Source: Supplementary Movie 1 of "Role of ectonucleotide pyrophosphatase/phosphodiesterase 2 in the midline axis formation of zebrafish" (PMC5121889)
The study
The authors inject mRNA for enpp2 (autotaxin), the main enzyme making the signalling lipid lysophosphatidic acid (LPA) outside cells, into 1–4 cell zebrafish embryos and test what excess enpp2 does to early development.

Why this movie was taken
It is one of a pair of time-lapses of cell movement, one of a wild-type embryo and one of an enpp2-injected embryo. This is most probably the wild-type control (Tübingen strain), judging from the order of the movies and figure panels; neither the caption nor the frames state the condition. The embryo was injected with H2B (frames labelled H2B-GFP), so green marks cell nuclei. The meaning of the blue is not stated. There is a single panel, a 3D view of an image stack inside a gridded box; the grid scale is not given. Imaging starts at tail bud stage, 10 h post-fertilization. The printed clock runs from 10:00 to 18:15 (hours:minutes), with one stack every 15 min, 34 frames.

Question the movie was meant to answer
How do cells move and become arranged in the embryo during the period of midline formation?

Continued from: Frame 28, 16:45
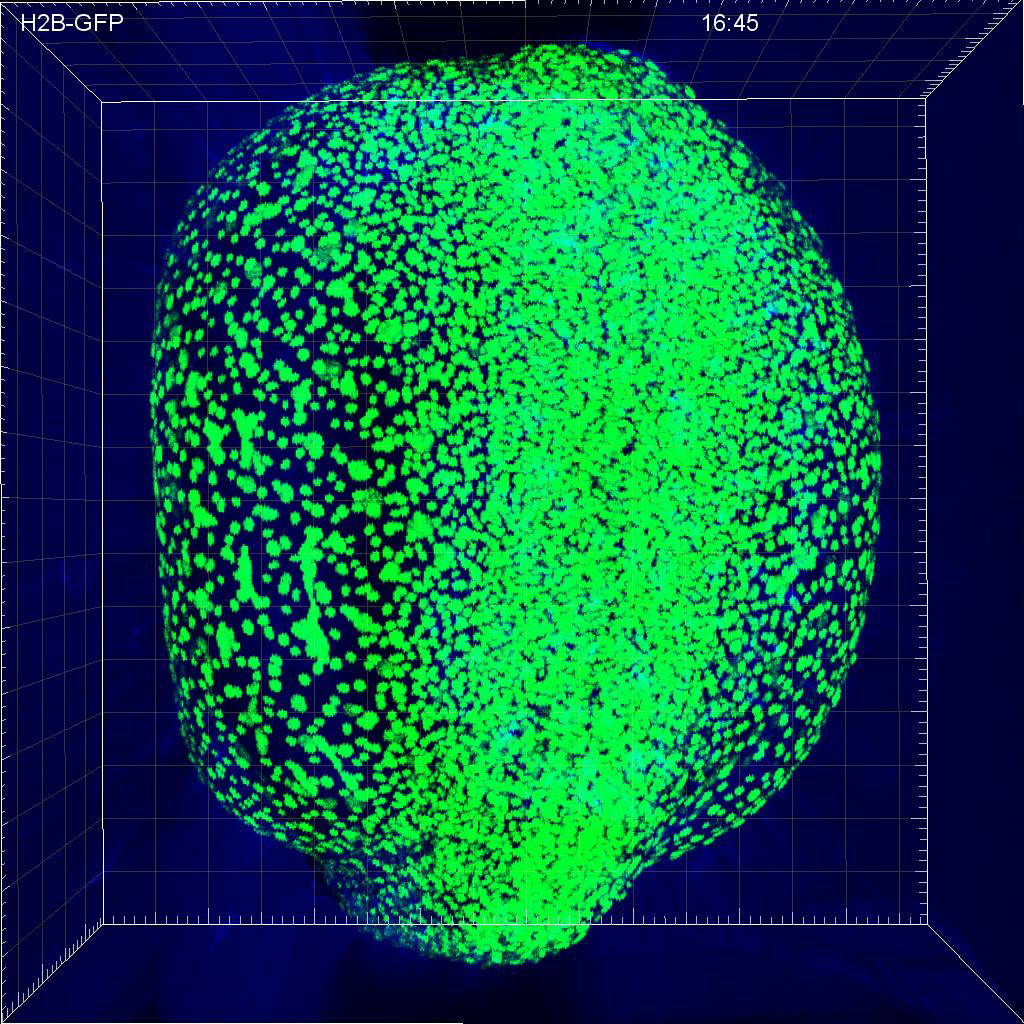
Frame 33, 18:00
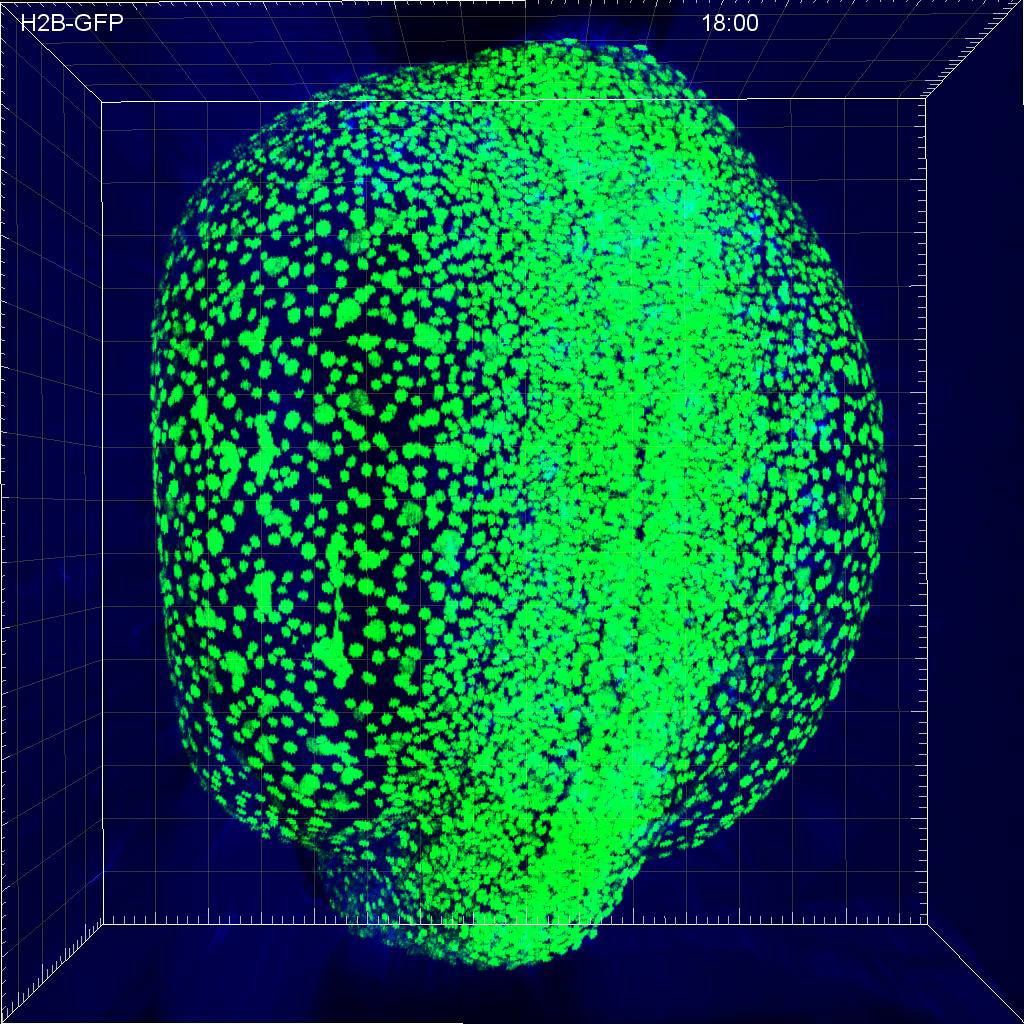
The axis keeps condensing into a compact, keel-like band, and its two halves can now be told apart again. The left border of the packed core moves medially at a steady pace, while the right border stays almost in place and becomes sharper as the adjoining flank clears; the core loses roughly a sixth of its width. The furrow that was barely traceable at 16:45 persists or re-forms: a lengthwise midline gap, patchy at first, is clear by 18:00, widest toward the presumed anterior end. It may be a groove between the two sides of the neural keel, since zebrafish neural cells converge from both sides before a lumen opens, but nuclei alone cannot show its depth.

Surface nuclei on the left flank move toward the axis farther than the midline shifts in the same direction, while right-flank nuclei hardly move. A rigid turn would carry the right flank along too, so rotation alone cannot explain this; either a slight turn is offset by right-flank convergence, or the left flank converges more. The presumed yolk syncytial clusters shift about as far as the midline and no farther than the surface nuclei above them, so they show no independent movement. The posterior bulge changes little, and no somite blocks are distinguishable.

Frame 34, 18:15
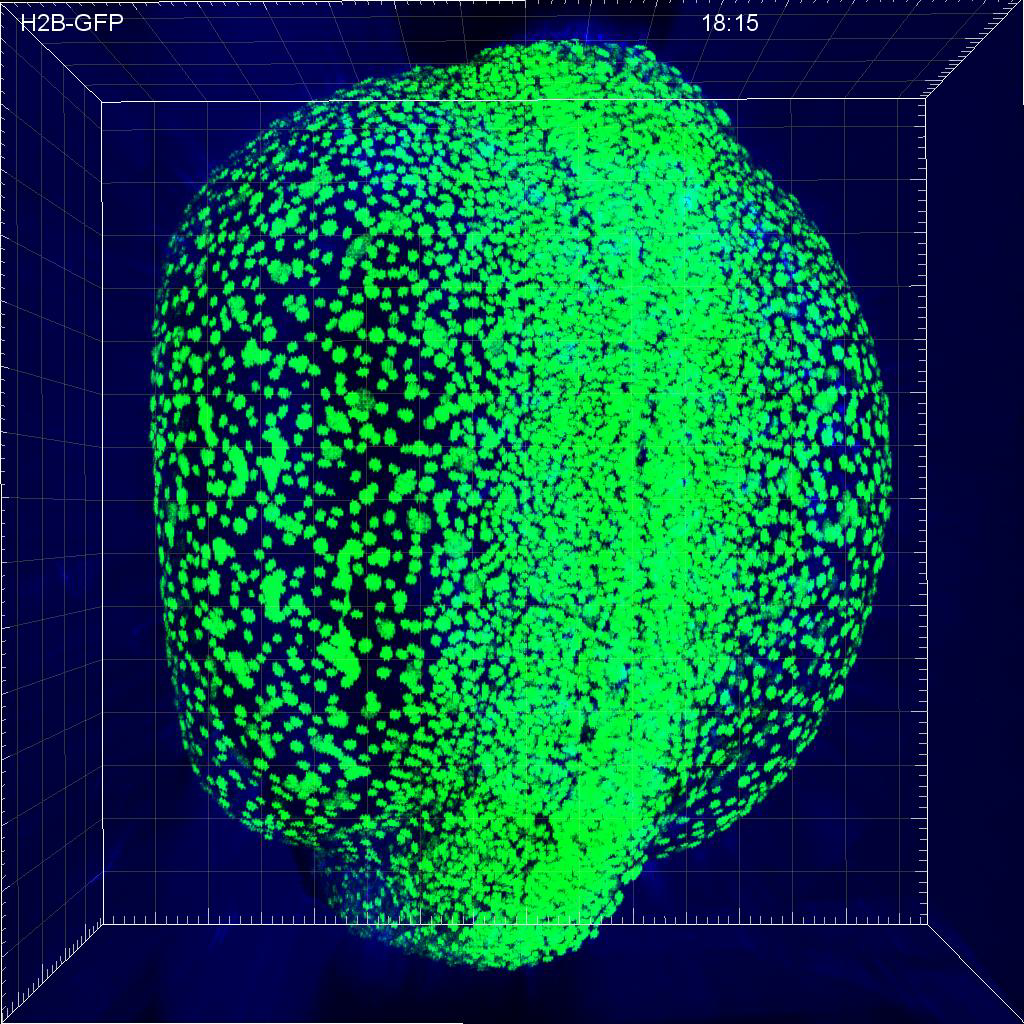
The axis holds its form in this last quarter hour, with converging cells still packed into a two-sided, keel-like band. The midline gap persists almost in place and remains widest toward the presumed anterior end, which supports a real separation between left and right halves, although its depth is still unknown. The left border of the core hardly advances, so little further narrowing can be claimed here.

The presumed yolk syncytial clusters keep their shapes and shift slightly medially, more than the midline does, and the surface nuclei around them shift by about the same amount while the right flank stays still. Simple rotation should move the midline at least as much, so the left flank as a whole is probably still converging; nothing here sets the syncytial nuclei apart from the layer above them, and the step is small.

The movie ends with a compact axis, but no distinguishable somites or freely projecting tail. At standard temperature, 18 h embryos have about 18 somites, so this embryo probably remains delayed, as its late epiboly suggested, although superficial nuclei may hide somites.

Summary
A zebrafish embryo turns a sheet of cells spread over the yolk into a narrow body axis by closing over the vegetal pole and then gathering cells at the dorsal midline. H2B-GFP shows this only as moving nuclei. From 10:00 the deep cells advance over the exposed yolk, and the opening is gone by 12:30. Sparse, sharp nuclei hold their spacing in the gap, probably an enveloping layer already spanning it. By 13:00 the margin cells form a dense patch, probably the tail bud, which moves toward the presumed ventral side and reaches the rim by about 15:30. The left flank empties first and the lower right flank opens from about 14:15, as expected if lateral deep cells converge dorsally. The packed core then narrows by about a third between 15:30 and 18:00. A midline furrow is evident by 14:15, barely traceable at 16:45 and clear again by 18:00. By 18:15 the axis is a compact two-sided band, probably the neural keel above mesoderm, with bulging ends. No somites can be distinguished.

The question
The movie answers the question partly. Cells close the blastopore (10:00 to 12:30), pool in a presumed tail bud (13:00), then become concentrated in a dorsal band while the flanks thin. Comparing 11:00, 14:15, 16:45 and 18:15 shows this change from an almost uniform coat to a dense axis with a midline gap. Convergence is real: late in the movie left-flank nuclei move toward the axis faster than the midline shifts, while right-flank nuclei stay almost still, which a rigid turn cannot produce. A slight turn or stronger convergence from the left could explain the midline's rightward drift. Individual paths and intercalation remain unresolved, and notochord, neural and somite cells cannot be told apart. The paired movie is labelled as enpp2-injected and this one is not, so this is probably the control; one embryo of each, seen from different angles, cannot establish what enpp2 does.

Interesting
First, elongated nuclear clusters on the left flank lie parallel to the axis and shift medially up to 18:15. They could be yolk syncytial nuclei converging with the overlying cells, since nearby surface nuclei move as far or farther. Confidence is moderate in their identity, and there is no sign of independent movement. Labelling the syncytial layer alone and correcting for rotation would test this.

Second, the blastopore closes unevenly: between 10:30 and 11:45 the lower and left margins do most of the travelling. This could reflect regional differences in convergence or yolk-layer tension, though a slow turn of the embryo could add to the left-right part. The asymmetry is clear in this embryo, but its cause is uncertain; embryos with a dorsal marker and an actomyosin reporter, plus local laser cuts, could test it.

Third, the yolk plug closes about two and a half hours after the 10:00 clock start, although tail bud stage normally follows closure. The enpp2 movie also seems to show uncovered yolk at its 10:00, so a cause common to both, such as cooling, mounting, injection or the stage assigned, is more likely than a peculiarity of this embryo. The mismatch is fairly certain, its cause is not; unmounted, uninjected siblings at a recorded temperature would separate these.

